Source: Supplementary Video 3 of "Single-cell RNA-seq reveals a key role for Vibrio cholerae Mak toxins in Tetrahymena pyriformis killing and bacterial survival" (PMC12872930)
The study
The authors incubate the bacterium Vibrio cholerae with the bacteria-eating ciliate Tetrahymena pyriformis, profile bacterial gene expression cell by cell, and test mutants lacking genes for the Mak proteins (a pore-forming toxin family) for effects on the ciliate and on bacterial survival.

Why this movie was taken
It is one of three matching videos, of wild type, a makA deletion mutant, and that mutant with makA put back in trans on a pBAD24 expression plasmid. This one should be the complemented strain (ΔmakA-makA+). Bacteria (about 10^8 per mL) and ciliates (about 10^3 per mL) were together in artificial seawater at room temperature for about 5 h before filming. Single panel, phase contrast, transmitted light, greyscale; no fluorescent marker. Described as real-time video; frame interval and clock are not given. 274 frames. Scale bar 25 µm.

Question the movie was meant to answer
What is the condition and behaviour of T. pyriformis after about 5 h with the makA-complemented strain?

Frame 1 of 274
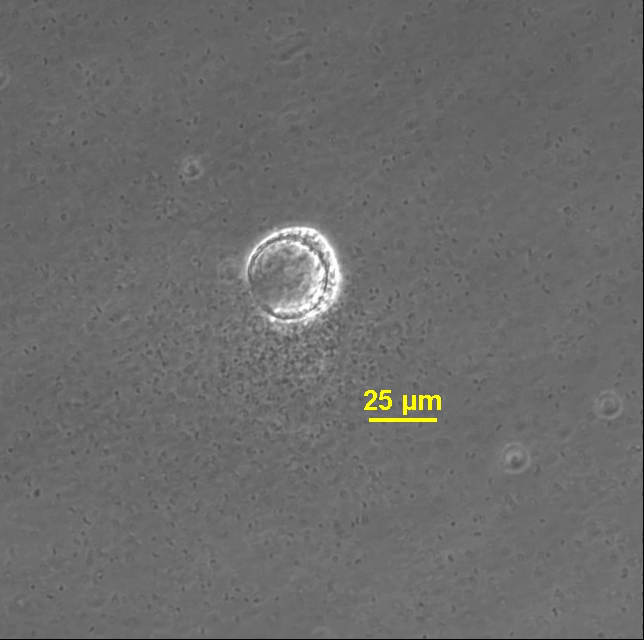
The system is a predator and its prey: the ciliate *Tetrahymena pyriformis* among *Vibrio cholerae*, the small dark rods scattered through the fluid. A healthy *Tetrahymena* is pear-shaped and swims by beating rows of cilia. Its oral cilia sweep bacteria into food vacuoles, which acidify and digest them, while a contractile vacuole expels excess water. In other work, MakA is a flagellum-secreted α-pore-forming toxin that acts with MakB and MakE (PMC8617504) and can bind and remodel host membranes, especially at low pH (PMC8824476), so a food vacuole is a plausible target. Here *makA* should be restored from a plasmid, testing whether its return restores any harm lost in the deletion mutant.

After about 5 h, this ciliate has lost its pear shape and rounded up to roughly 35 µm across. One huge rounded compartment nearly fills it, pressing the granular, bright cytoplasm into a crescent along one side. This is probably a swollen vacuole, either a food vacuole or a contractile vacuole that fails to empty. Seawater alone is unlikely to cause it: salt should draw water out of the cell, and in the matching Δ*makA* movie ciliates in the same medium stay pear-shaped and swim. The cell outline still looks largely continuous, so I would not call it lysed.

Bacteria crowd densely against one flank. They may be drawn by ciliary currents, attracted to leaking nutrients, or released by the ciliate; one frame cannot distinguish these, or show whether the cilia beat.

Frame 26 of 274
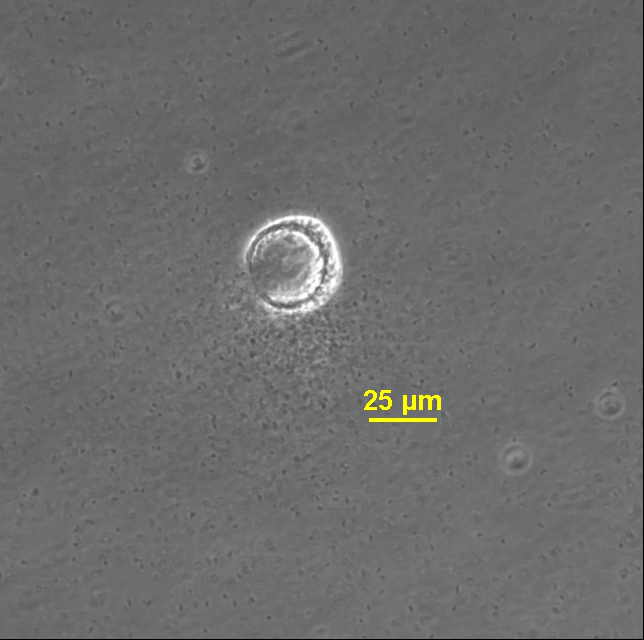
The ciliate makes no vigorous swimming movement: it creeps only about 4 µm, away from the crowded bacteria. Distant suspended bodies move much less, so drift of the whole sample does not account for this. A small body closer to the cell also shifts, however, which suggests a local current, perhaps from weak ciliary beating. Individual cilia are not resolved, so I cannot yet call the cell paralysed or actively moving.

The large compartment persists, and the crescent of granular cytoplasm beside it looks slightly thicker by the end. Because its width fluctuates along the way, a small tilt or cortical deformation is as likely as partial emptying. There is no clear contractile-vacuole cycle and no burst, so the surface membrane is apparently still holding.

The bacteria continually change places, yet their cloud stays beside the same flank as the ciliate shifts. Attraction to leaked nutrients or trapping by a feeding current could maintain it; neither demonstrates MakA action.

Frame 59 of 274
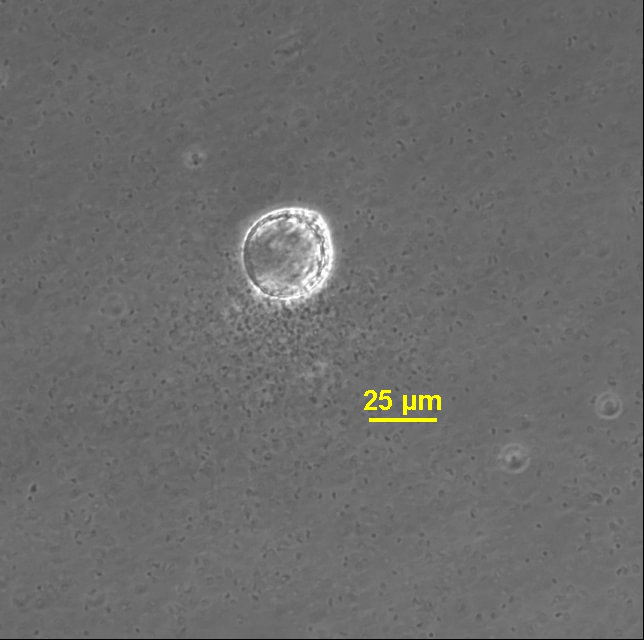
The ciliate most likely rolled or tilted, so that its cytoplasmic cap moved partly over or under the large compartment. The granular crescent thins to roughly half its width, mostly in one early step, then stays thin. The compartment looks slightly wider, but the whole cell becomes a little narrower in outline, so turning explains this better than swelling alone. A focus change or real redistribution of cytoplasm remains possible. This supports reading the earlier thickening of the crescent as tilt rather than vacuole emptying.

The cell also creeps another 4 µm away from the bacterial crowd. The nearest suspended body moves 2–3 µm roughly the same way while the far ones barely move, so a local current may account for part of this. A few cilia may still beat, but directional swimming is absent. The surface remains continuous, with no rupture.

Two pale, out-of-focus bodies lie in the crowd, and neither is newly released. The farther one was already there at frame 1 and has not moved, so it is probably stuck to the glass. The other, beside the flank, is probably the faint ring that lay against the thin-walled side at the start and has since slid round to the edge of the crowd. The bacteria remain gathered on the same flank.

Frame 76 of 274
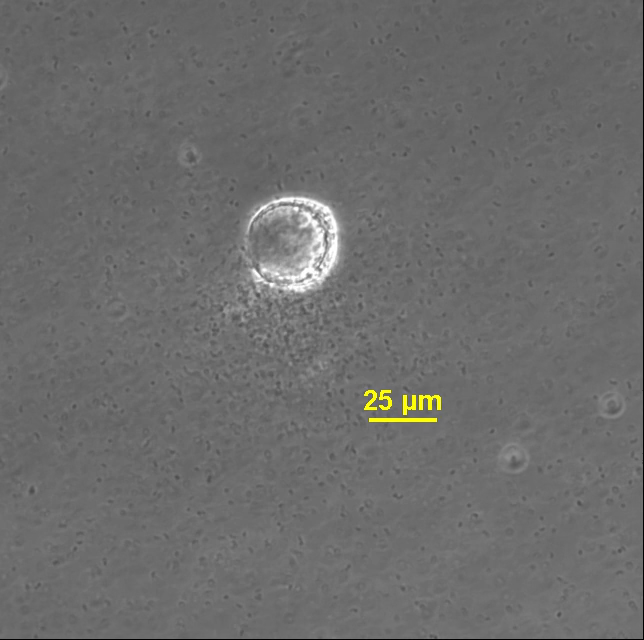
The ciliate moves in a stop-start way, which fits residual, intermittent ciliary beating better than steady drift. It shifts about 4–5 µm farther from the bacterial crowd in two short steps, early and late, with a pause and slight slip back between them; the most distant bodies barely move. Weak currents or jostling by bacteria remain possible, since cilia are not resolved, and there is still no directed swimming.

The cell also probably keeps rolling slowly. More granular cytoplasm comes into view along the inner side of the crescent, and the angular corner of the cell smooths out, while its overall size hardly changes. That argues against rapid swelling or emptying of the vacuole.

On the thin-walled side, the rim fades late and looks notched close to the bacteria. A tilt could put this edge out of focus, but a local membrane weakness is worth watching for. The compartment does not collapse, and no contents visibly stream out, so rupture is not shown. Bacteria and pale fuzzy material remain beside that flank.

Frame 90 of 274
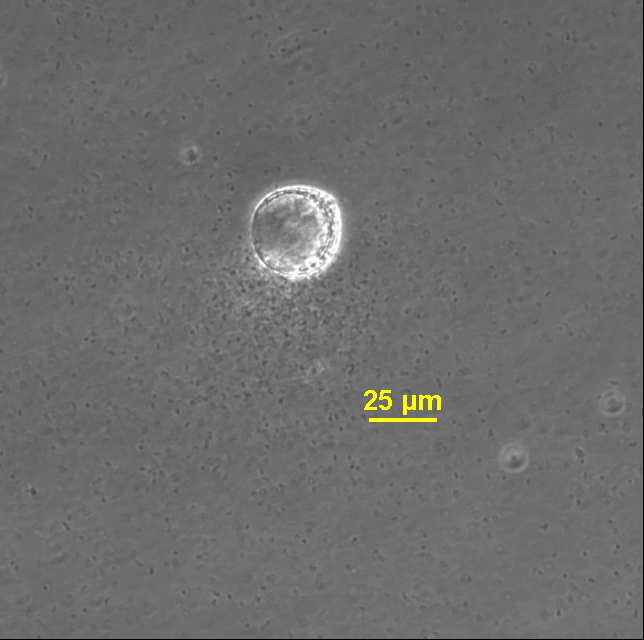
The ciliate is still intact and appears to be rocking rather than rolling steadily one way. The thin-walled rim that had faded and looked notched is a sharp, continuous line again from about the middle of this interval, and the angular corner at the cytoplasmic cap has returned. This weakens my suggestion of a local membrane weakness: tilt or focus explains the faded rim better than a tear. Cell and compartment keep nearly the same size, so there is still no sign of emptying or lysis.

The cell creeps another 4–5 µm away from the crowd, with a small early shift, a pause and most of the movement late. That repeats the stop-start pattern and fits weak, intermittent ciliary beating, though cilia remain unresolved.

The farther pale patch stays exactly in place as the cell moves off, so it is not tethered to the cell and is probably fixed to the glass. The bacteria are not left behind: next to the flank they stay as dense as before and thin out gradually with distance, so the crowd re-forms around the displaced cell.

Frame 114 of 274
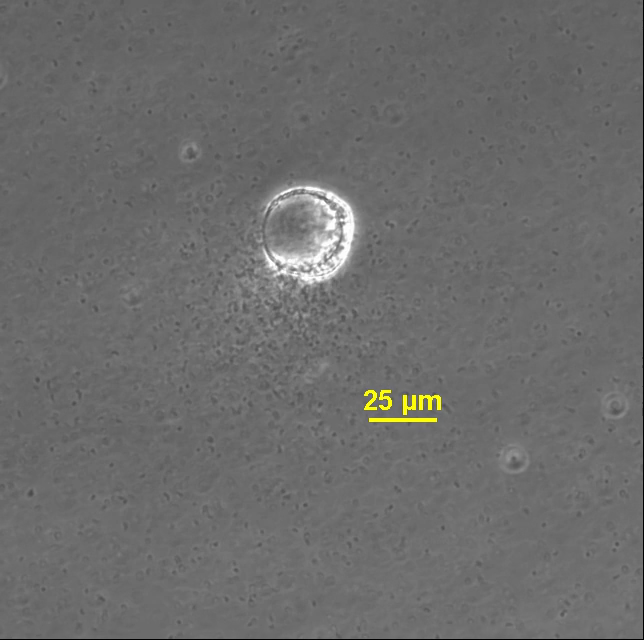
The ciliate is still weakly displaced rather than swimming. After slipping back about 1.5 µm toward the crowd, it creeps about 4 µm, now mostly sideways along the bacterial crowd instead of straight away from it, while the nearest suspended bodies shift about 1 µm or less. This run is steadier than the earlier stop-start steps. Residual ciliary beating is still the likeliest driver, though a weak local current or pushing by bacteria could do the same.

The cell turns, abruptly at first and then gradually: it tilts and swings in the image plane by a little over 10°. The granular cytoplasmic cap broadens and a bright, scalloped edge appears over the compartment's inner border, so cytoplasm seems to overlap the compartment rather than the compartment shrinking. The cell and the thin-walled rim keep their size and continuity, with no contractile-vacuole cycle or lysis.

The bacteria remain dense right up to the flank, and the densest sector swings several degrees in the same sense as the cell. Either the crowd belongs to one part of the cell surface, through leaked nutrients or a local current, or it simply trails behind a cell that is moving sideways; this interval cannot separate the two.

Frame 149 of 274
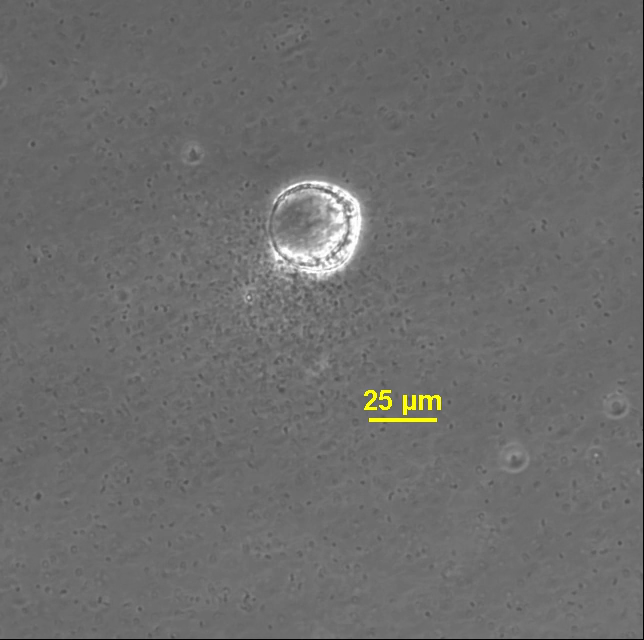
The ciliate stays intact but still cannot swim. It creeps about 3–4 µm obliquely away from the bacterial crowd, mostly midway through the interval, pausing before and slowing afterward. The nearest suspended body shifts about 1 µm and the farther ones hardly at all, so weak, intermittent ciliary beating remains the likeliest driver, though cilia are still unresolved.

A small, bright, round body becomes distinct among the bacteria near the cell's flank, and late on lies several micrometres farther out. It is probably the faint ring that has hovered in this part of the crowd all along, now coming into focus, so it should not be counted as a fresh release of material. Its origin before the movie, as an egested vesicle or as debris, is unknown.

The bright cytoplasmic edge over the compartment recedes somewhat and the angular corner sharpens again, consistent with continued rocking. Neither cell nor compartment shrinks, and the vacuole shows no emptying cycle.

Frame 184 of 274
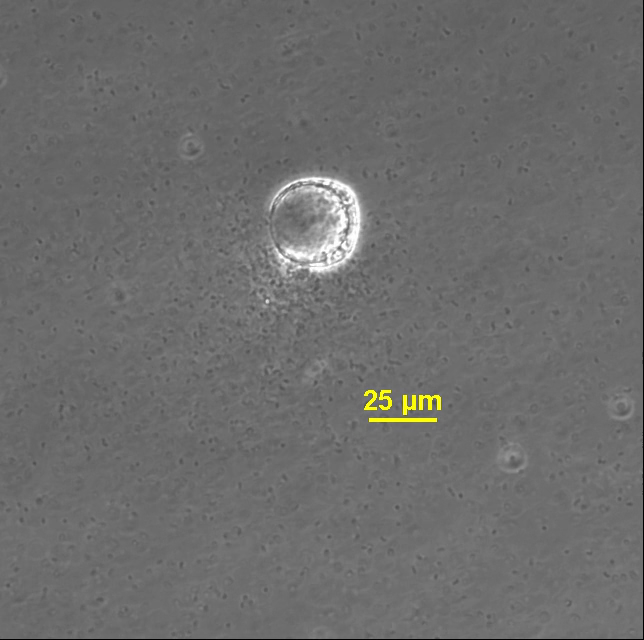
The ciliate nearly stalls in place but turns. It shifts only about 1–2 µm overall, while the nearest suspended body moves about 2–3 µm in roughly the same direction, mostly late. Local flow could therefore account for much of the cell's displacement here, so this interval gives little support for residual ciliary beating, which my earlier notes favoured.

Late on, the cell swings back by about 10° in the image plane, reversing part of its earlier turn. Granular cytoplasm with vesicle-like bodies now lies more along the side away from the bacteria, and that side flattens, but overall size holds. The rotation explains this rearrangement without any new vacuole. The huge compartment neither empties nor bursts.

The small bright body among the bacteria moves about 10 µm sideways along the crowd and slightly toward the flank, hovers there, then drifts outward again. Stirring by swimming bacteria or a weak recirculating current fits this better than steady outflow from a leak. Bacteria remain densest at the same flank, so a local attractant is still plausible but unproven.

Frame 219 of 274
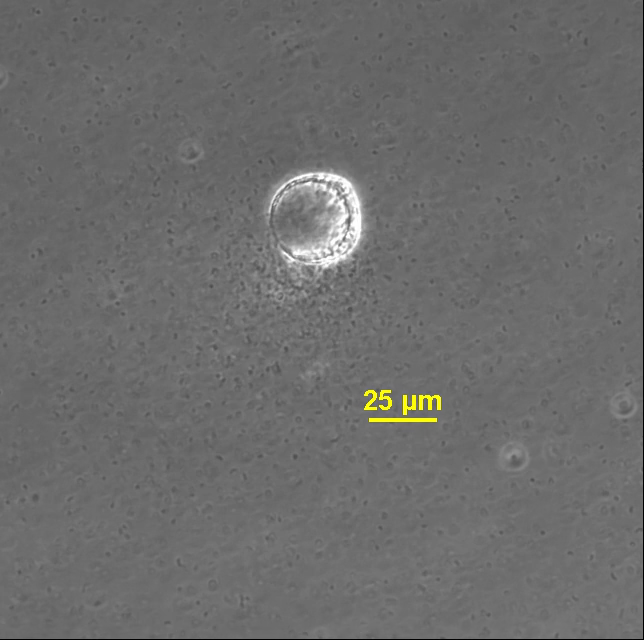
The ciliate stays swollen and essentially immobile. It wobbles about 2 µm one way and back, ending only about 2 µm farther from the bacterial crowd, mostly late. The nearest suspended body moves about 3 µm early, in the opposite direction to that net drift, then slips back as the cell makes its late shift. This non-uniform motion suggests a local circulation around the cell. Weak ciliary beating could drive it, but so could bacterial stirring or ambient flow, and nothing here restores swimming.

The cell swings back another 10° or so in the image plane, and the densest sector of bacteria follows in the same sense, although the cell has hardly moved. A crowd merely trailing behind would not swing this way. This favours bacteria being held near one part of the cell surface, by leaked nutrients or a current made there.

The small bright body in the crowd drifts outward, then turns into a dim ring and moves about 6 µm back toward the flank. It is probably one small vesicle or granule going out of focus, and its return argues further against steady outflow from a leak. The giant compartment neither empties nor bursts, and the rim shows no rupture.

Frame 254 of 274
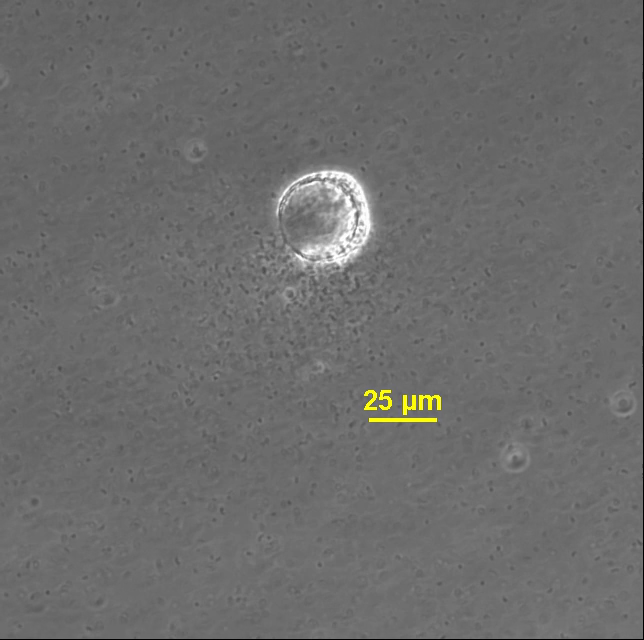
The ciliate remains swollen and unable to swim, and nothing here requires ciliary beating. It drifts about 3 µm, away from the crowd and partly along it, in slow small steps. The nearest suspended body ends about 2 µm along in roughly the same direction, moving mostly late, while farther ones hardly shift, so local flow could carry most of this drift.

Cytoplasm squeezed between the compartment and the cortex now shows a clearer row of vesicle-like bodies, and the angular corner sharpens again. Renewed rocking or a small focus change explains this better than new vacuoles, because cell and compartment keep their size. There is still no emptying cycle or rupture.

The small ring-like body in the crowd hovers within a few micrometres and ends alongside the displaced cell, so local currents or stirring seem to hold it there, not a steady outflow. Bacteria stay packed against that flank; the pale haze among them is less obvious, possibly through focus. Attraction to leaked nutrients remains plausible but untested.

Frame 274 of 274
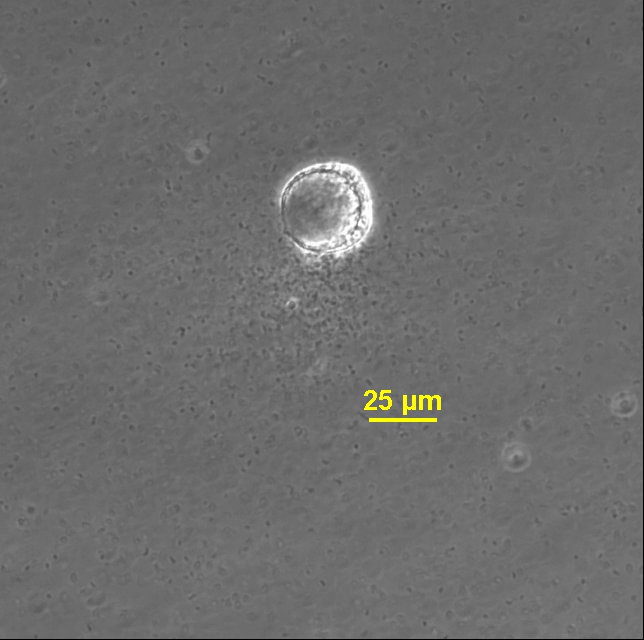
The ciliate ends the movie still swollen and unable to swim, though weak propulsion is plausible again. After almost no movement it jerks about 3 µm away from the bacterial crowd within three or four frames and turns back a few degrees. During that jerk the small body in the crowd stays put, having drifted outward earlier, and the nearest suspended body hardly moves, so no current sweeping the whole area carried the cell. A brief burst from a few cilia could, as could a local shove from bacteria at that flank.

The lower rim near the bacteria looks slightly kinked, but no rupture is seen, and neither cell nor compartment shrinks. Bacteria still pack behind that flank.

This ciliate therefore shows severe rounding and vacuolation without visible lysis. The matching movies make restored MakA toxicity the likeliest reading: two ciliates with wild-type bacteria are also rounded around a giant clear compartment, whereas ciliates with the Δ*makA* mutant are pear-shaped and swim. One cell still cannot establish it, because the injury began before filming.

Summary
*Tetrahymena* normally swims and feeds with its cilia, packing bacteria into acidic food vacuoles while a contractile vacuole expels water. In other work, MakA binds and remodels host membranes, especially at low pH (PMC8824476), so food vacuoles are a plausible target. By frame 1, after about 5 h with bacteria, this ciliate has already rounded to about 35 µm, with one giant compartment pressing its cytoplasm into a crescent. That state persists to frame 274, with no emptying cycle, visible lysis or recovery.

The cell ends about 28 µm from where it began, moving in stop-start steps before frame 90, more steadily to 114, nearly stalling between 149 and 219, and jerking about 3 µm near frame 267. The nearest suspended body moves only about 6 µm overall. Weak ciliary beating probably contributes, although local flow could explain some intervals. The cell also tilts and turns roughly 30° one way by about frame 120, then most of the way back; this accounts for the changes in the crescent. Bacteria stay equally dense beside one flank throughout. No clock is given, so frames cannot be converted to firm times.

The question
The movie answers partly. This ciliate is rounded, swollen by a giant vacuole-like compartment and unable to swim in a directed way, but no rupture is seen. Frames 1, 114, 219 and 274 show the persistent swelling and intact outline; frames 1 to 114 show most of the creeping. It is severely impaired but not visibly lysed; whether it is alive is not shown.

The matching movies support restored MakA toxicity. Two ciliates with wild-type bacteria are likewise rounded around one giant clear compartment. With the Δ*makA* mutant, ciliates stay pear-shaped, about 44 by 31 µm, and swim about 3.6 µm per frame, against a net 0.1 µm per frame here. Seawater alone therefore does not explain the damage. The authors describe this movie as restored killing; the frames show crippling, not the moment of death. Only one cell is seen, the damage preceded filming, and plasmid overexpression could contribute, so counts of many cells and a vector-only control are needed.

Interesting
1. The bacterial crowd follows the ciliate, and its densest side swings about 25° and back as the cell turns, lagging slightly. A pale patch beyond it, present from frame 1, never moves and is probably fixed to the glass. The bacteria thus seem held near one part of the cell surface, by leaked nutrients or a local current, rather than merely trailing. I am confident that they follow, moderately that they turn with the cell, and unsure why. The wild-type movie shows equally swollen cells without such a crowd, so crowding does not simply follow from swelling. Non-chemotactic or non-motile mutants and inert beads would separate these.

2. One compartment fills most of the cell without visibly cycling or bursting. It could be a swollen or fused food vacuole, or a blocked contractile vacuole. I am confident of its persistence, and its recurrence with wild type suggests a common MakA-dependent injury, but I am not confident of its identity. Dextran feeding, pH dyes and a contractile-vacuole marker, filmed from the start of incubation, would identify it.

3. The cell creeps mostly away from the crowded flank, sometimes in jerks that nearby bodies do not share (near frames 60, 76 and 267). Weak, intermittent ciliary beating could both propel it and gather bacteria, implying loss of coordination rather than complete paralysis. I hold this with low to moderate confidence, since bacteria could also push. High-speed imaging of cilia with tracer beads, compared with killed ciliates, would test it.

